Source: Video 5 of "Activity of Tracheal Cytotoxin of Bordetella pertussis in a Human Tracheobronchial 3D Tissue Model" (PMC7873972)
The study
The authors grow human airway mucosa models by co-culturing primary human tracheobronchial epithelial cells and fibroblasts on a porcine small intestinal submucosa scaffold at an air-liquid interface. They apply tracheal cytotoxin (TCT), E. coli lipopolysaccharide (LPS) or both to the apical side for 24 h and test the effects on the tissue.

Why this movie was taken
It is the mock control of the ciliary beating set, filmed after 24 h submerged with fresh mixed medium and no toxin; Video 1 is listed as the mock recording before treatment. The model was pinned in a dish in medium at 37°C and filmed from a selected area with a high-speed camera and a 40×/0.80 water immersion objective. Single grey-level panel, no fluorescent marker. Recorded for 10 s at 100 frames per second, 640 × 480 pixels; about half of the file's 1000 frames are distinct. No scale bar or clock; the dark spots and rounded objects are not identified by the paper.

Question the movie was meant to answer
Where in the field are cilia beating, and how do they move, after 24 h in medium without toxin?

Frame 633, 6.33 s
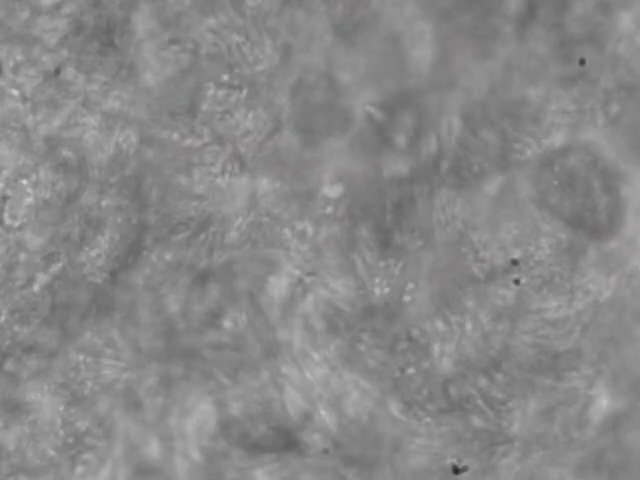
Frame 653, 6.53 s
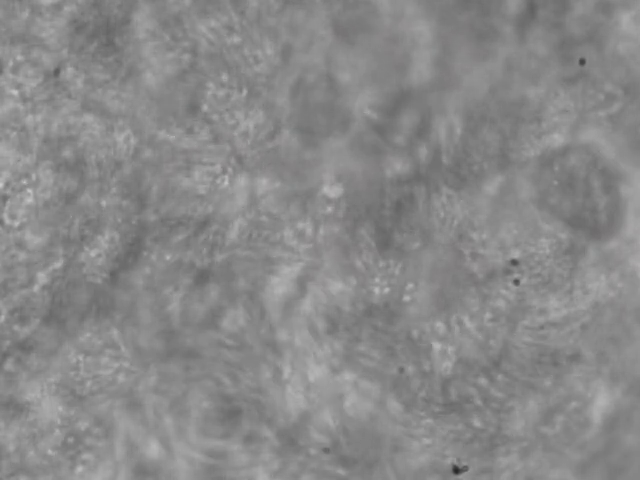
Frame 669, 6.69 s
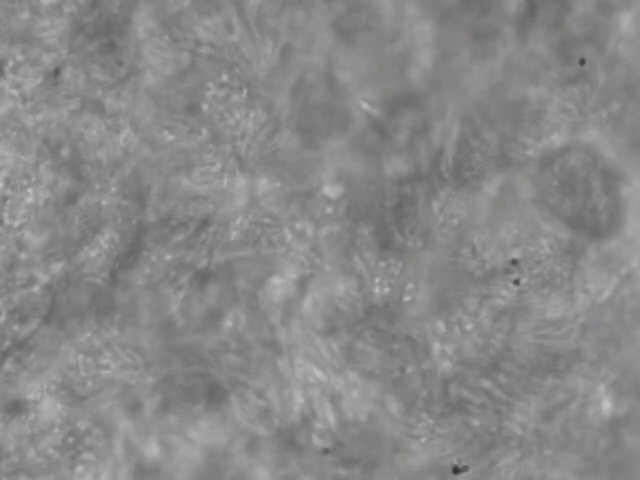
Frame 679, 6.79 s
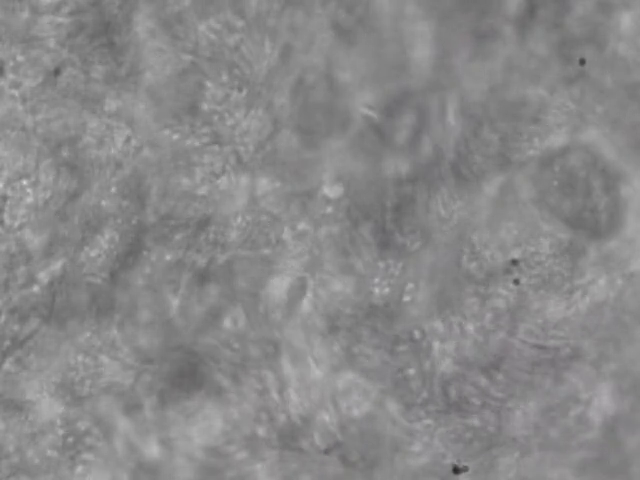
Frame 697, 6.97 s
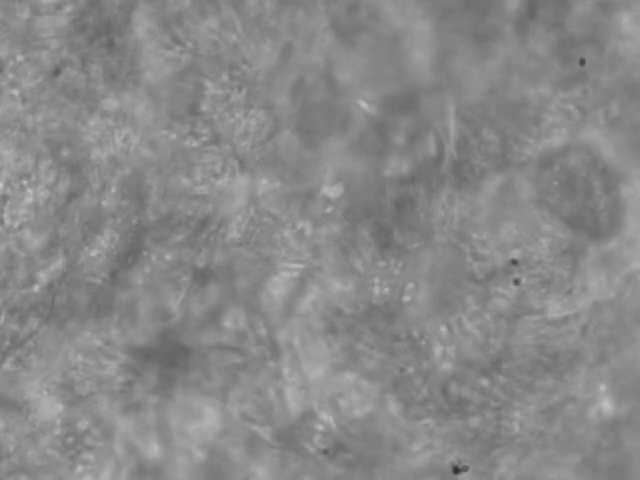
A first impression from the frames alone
Transport appears to slow and bend as the body crosses the quiet cleft. From the contact sheets, the body covers about the same distance from 6.28 to 6.79 s as from 6.79 to 7.31 s. From 7.31 to 7.78 s it moves only about half as far and its course flattens. Its veil then lingers beyond the cleft until about 8.8 s. The notes describe a nearly straight course at an almost steady speed, so this is a revision by eye. Inference: the near-surface flow may be weaker over a strip with few beating cilia, or the body may drag on the surface or mucus, or rise to a different height. A speed that follows the map of beating would be evidence for ciliary drive over bulk convection.

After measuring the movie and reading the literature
Drifting clump slows slightly, not over quiet strip
One clump drifting over cultured human airway lining slowed by about a tenth before it reached a strip with little ciliary beating, showed no further dip over the strip and no recovery beyond it, and slowed strongly only while leaving the picture; what caused either slowing was not tested.

The cause could not be tested: no heights, no beads over this field, no stopped cilia. Everything below rests on one clump crossing one strip, with two other bodies for comparison.

A dark clump drifts up and left over mock-treated human airway tissue. By eye, the first reader thought it halved its speed and flattened its course at a strip with few beating cilia. Tracking shows a drop from about 190 px/s to 163-173 px/s. The third interval covers 84% of the second's distance, and more than half of that shortfall is its shorter duration. The course steepens by about 5 degrees and does so unsteadily. The drop exceeds tracking error, because injected images at constant speed were recovered with a spread of 2-3 px/s.

The drop is in place before the strip. In the strip, where beating averages about half the field median, speed is 173 px/s; on the vigorous ground beyond it is 172. Close local control is therefore not supported. Control by beating averaged over about 50 px is not excluded: the clump's speed correlates with that map at 0.69-0.88, but shifted maps match it in 8-21% of trials, and the relation is reversed in the other two of three bodies.

The lingering is real but occurs at the left picture edge. After about 8.05 s the visible part slows to about 70-80 px/s and stays 0.2-0.3 s longer than constant-speed simulations. The clump is then partly out of view and changing outline, so tumbling, a hidden tail, surface contact and slower flow cannot be told apart.

The likeliest account, an inference at about 60%, is a tumbling clump in flow that is uneven in place and height. Three of three bodies drift the same way at different speeds. Focus as a stand-in for height gives mixed evidence: two bodies move faster when darker, one does the opposite, and the clump is slowest at the edge when dark and compact. Height stays a candidate.

No comparable body appears in the five other movies opened. The source paper does not discuss these bodies in the passages read, but its control bead tracks after 24 h already diverge and bend. The nearest opened paper, PMC5510807, reports bead speed falling with height over nasal cilia; others treat ciliary density and mucus aggregates. What is left is one inconclusive comparison of speed with a beat map. Observation partly confirmed, interpretation not supported, interest low.

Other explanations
1. Drive by beating averaged over a wider area (about 20%). For: in body 3 speed correlates with the 48 px-smoothed map at r 0.69-0.88, and broad beating falls from 1.6 to 1.0 as speed falls. Against: shifted maps do as well in 8-21% of trials (9-14% in the same bands); the sign is reversed in 2 of 3 bodies (body 1 -0.72 and -0.79, body 2 -0.87), though those are also within chance (p of shifted maps at least as high 0.89-0.94); body 3 is slowest (67 px/s) at the edge where broad beating is 1.5.
2. Drive by beating in the strip itself, the reader's reading (about 5%). For: fine-map r 0.22-0.48 in body 3 and 0.31-0.57 in body 2. Against: chance level (p 0.24-0.41), body 1 is -0.62 to -0.72, no dip in the strip, no recovery beyond.
3. Drag on surface or mucus (about 10% for the small slowing; open for the edge slowing). Mucus-particle aggregates dragged along epithelium are reported in mouse trachea (PMC2654158). Against: no stop or jump in the strip; no contact is visible.
4. Tracking or frame-edge effect alone (about 5%). Against: injections and exit simulations. Not excluded for the edge: a hidden tail or shape change, since templates were fixed.
Uniform stage drift as sole cause is excluded by three different speeds; sheared convection is not and belongs to the best account.

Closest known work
Nearest: PMC5510807 (opened, passages): bead speed over human nasal cilia in water falls with height above the cilia, and regression also includes beat measures. Same: tracer speed over cilia. Differs: side view with measured height, no quiet strip. PMC2654158 (opened, passages): particle transport in submerged mouse trachea, with occasional mucus-particle aggregates; averages, not local maps. PMC12779159 (opened, passages): simulation of cilia density and cluster spacing; no tracked debris. PMC7242329 (opened, passages): human cultures and model, swirl size scales with ciliary density. PMC8008965 (opened, passages): bead speed and path deviation in mouse trachea. PMC7873972 (source, opened): bead tracks without beat-map comparison. PMC3953516 seen only as a search opening. Left as new: one clump's speed set against the beat map beneath it, with an inconclusive result; no new principle.

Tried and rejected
Darkest-pixel tracking jumps when the dark lobe switches side (45 px between 7.77 and 7.93 s); fitted centroids used instead. x fits after about 8.45 s are unreliable, so the late claim rests on y velocity and visible area. Body 1 before about 2.5 s is too noisy and its exit is edge-biased; body 2 gives only 0.8 s of clean track. Rejected after retesting: the earlier statement that the sharpest body being fastest supports a height cause; focus and speed agree in 2 of 3 bodies only and disagree at body 3's exit. Beat maps in four windows or bands and two smoothings never beat shifted maps at 5%.

